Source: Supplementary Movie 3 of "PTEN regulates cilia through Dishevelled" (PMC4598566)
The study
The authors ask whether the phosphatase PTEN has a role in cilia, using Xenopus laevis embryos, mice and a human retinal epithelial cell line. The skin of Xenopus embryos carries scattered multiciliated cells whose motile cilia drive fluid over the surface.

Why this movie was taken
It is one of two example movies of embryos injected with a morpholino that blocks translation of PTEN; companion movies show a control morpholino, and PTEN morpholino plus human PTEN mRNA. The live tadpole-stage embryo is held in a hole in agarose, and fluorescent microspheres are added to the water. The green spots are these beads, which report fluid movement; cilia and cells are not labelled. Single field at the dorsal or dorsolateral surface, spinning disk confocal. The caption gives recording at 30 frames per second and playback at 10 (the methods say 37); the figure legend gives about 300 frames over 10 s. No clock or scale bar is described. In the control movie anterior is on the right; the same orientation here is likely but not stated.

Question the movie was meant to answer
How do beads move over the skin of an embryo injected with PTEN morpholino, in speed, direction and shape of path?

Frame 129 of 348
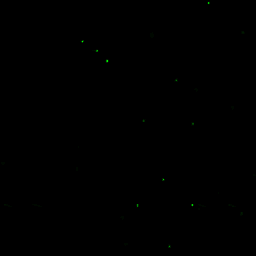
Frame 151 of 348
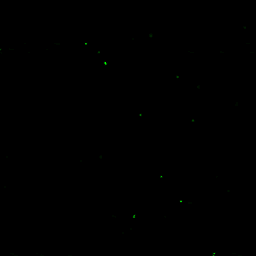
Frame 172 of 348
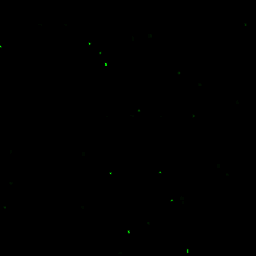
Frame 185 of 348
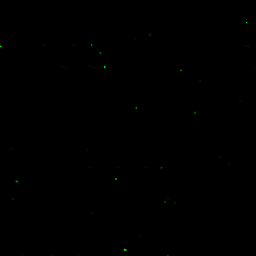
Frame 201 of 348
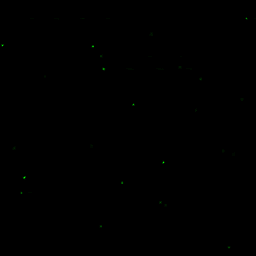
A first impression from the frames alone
Beads cross the same spot at very different speeds and headings, and a fast arched path recurs about 6 s later. A dim bead climbs head-ward, crests around frame 137, then bends toward the lower flank at roughly 12-18 percent of the field per second. It sharpens and slows strongly by frames 171-179. A second bead passes within about 2-3 percent of the field of that crest at frames 201-218, still climbing head-ward at only about 3-4 percent per second. A third bead reaches nearly the same crest at frames 315-318 and bends over it fast toward the lower flank, much like the first. One steady flow in a plane cannot give one place two velocities. Either layers at different depths move differently, or the local drive is intermittent. At both fast passages a slow bead lies within about 10 percent of the field, which favours layering. The notes saw layering only by comparing neighbouring places, where position could explain it; this comparison largely removes position. One guess is that the fast bead passes through a thin layer close to active cilia, or through a return layer above them.

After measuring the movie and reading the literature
Beads cross one spot at clashing velocities
Over the skin of one frog embryo with reduced PTEN, three fast beads curve over a small spot while a fourth, at a different time, drifts slowly through it about 70 degrees off their heading, so the water there is not one steady flat sheet.

Cilia on frog skin normally drive water along the body. In this PTEN-morpholino embryo beads wander in arcs, and the question was whether one place shows two incompatible flows.

It does, for three fast beads against one slow bead at one spot in one embryo. Beads A (f142), D (f309-315) and C (f322) pass within a few pixels of (89,147) at 1.2-1.4 px/frame toward the lower flank. Bead B passes it at f182-198 at 0.52 px/frame, climbing head-ward, about 70 degrees away. B starts inside the arc, ends outside it, and cuts the tracks of A and C at 62-67 degrees. Small position errors cannot remove that. All 15 strongly discordant records among 182 lie here, but they reduce to three bead pairs, all involving B.

A steady flow in one plane is therefore excluded at this spot (inference from established fluid mechanics). What replaces it is not shown. No fast and slow bead were there together, and from about f195 to f240 B was the only tracked bead within 45 px. A local change in drive remains possible.

I favour layers at different heights. The fast arc recurs after 180 frames. B was already slow 19-21 px from A while A ran fast. Elsewhere, speeds during B's crossing were unchanged: ratio 1.03 over 10 tracks. A, B and C change focus, so they probably change height.

Several results count against a simple version. A and B are equally dim at the crossing, so focus does not sort the speeds. Tracks after f221 run at about 0.85-0.87 of other times. The fast beads differ in speed along the arc. Which layer lies nearer the skin is unknown.

The second PTEN-morpholino movie repeats part of this: a dim and a brighter bead cross one place 3 frames apart on headings about 50 degrees apart, at similar speeds. The large speed contrast does not repeat. Control and rescue movies could not be tested, because the tracker used there misses the known spot. A PTEN-specific cause is untested.

The paper reports slower, more tortuous flow. Its Fig 1a appears to show the later part of this movie without B's crossing, and Supplementary Fig 1 shows fewer cilia but no flow. Height-dependent flow over frog multiciliated cells is known from side views (PMC7616087). This is a modest new case; tortuosity from one projection may mix layers. Recording two heights over labelled cilia would decide.

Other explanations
1. Local intermittent drive, e.g. a ciliated cell that pauses or redirects. For: B's crossing (f182-220) falls between the fast passages (f137-155, f309-345), and nothing nearby samples the flow. Against: no slowing elsewhere in that window, and fast and slow beads coexist 8% of the field apart. About 0.2.
2. Steep in-plane gradient near a turning point. It contributes: C goes from 0.57 to 1.37 px/frame within about 6 px. As sole cause it fails, because paths in steady planar flow cannot cross (established knowledge). About 0.05.
3. B touching skin or cilia, or differing in size. Ordinary brightness and a long smooth drift argue against; contact is not excluded. About 0.05.
4. Mislinking, splice or drift: rejected.

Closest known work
Nearest: PMC7616087 (opened). Same: Xenopus skin, flow varying strongly with height over multiciliated cells, nearly steady (fluctuations under 10%). Differs: normal embryos seen from the side, no crossing paths or turning point. Left as new: one top-view site in a PTEN morphant where paths cross with a more than twofold speed difference.
PMC7200650 (opened): stationary ciliary vortices at coral tissue under a parallel upper layer; different animal, imposed flow.
PMC5678121 (opened by word search, no matches; abstract): particle tracking over ciliated Xenopus skin after injury.
PMC4980428 (listing only): three-dimensional ciliary flow in Kupffer's vesicle.

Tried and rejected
Sorting velocity by brightness: weak across the movie (signed rho -0.18, including slow jittery tracks) and absent at the spot. The first pair test was swamped by jitter and replaced by a check. A stricter tracker for the control and rescue movies missed the known spot, so its zeros do not count. A first window test gave 1.19 from non-independent records; per track it is 1.03. My earlier statement that nothing repeated was wrong: crossings in the second PTEN movie, listed in a check, proved real by eye and frame by frame. Bead D could not be traced before about f309. Six records at (26,84) are one pair of faint slow tracks, discarded.

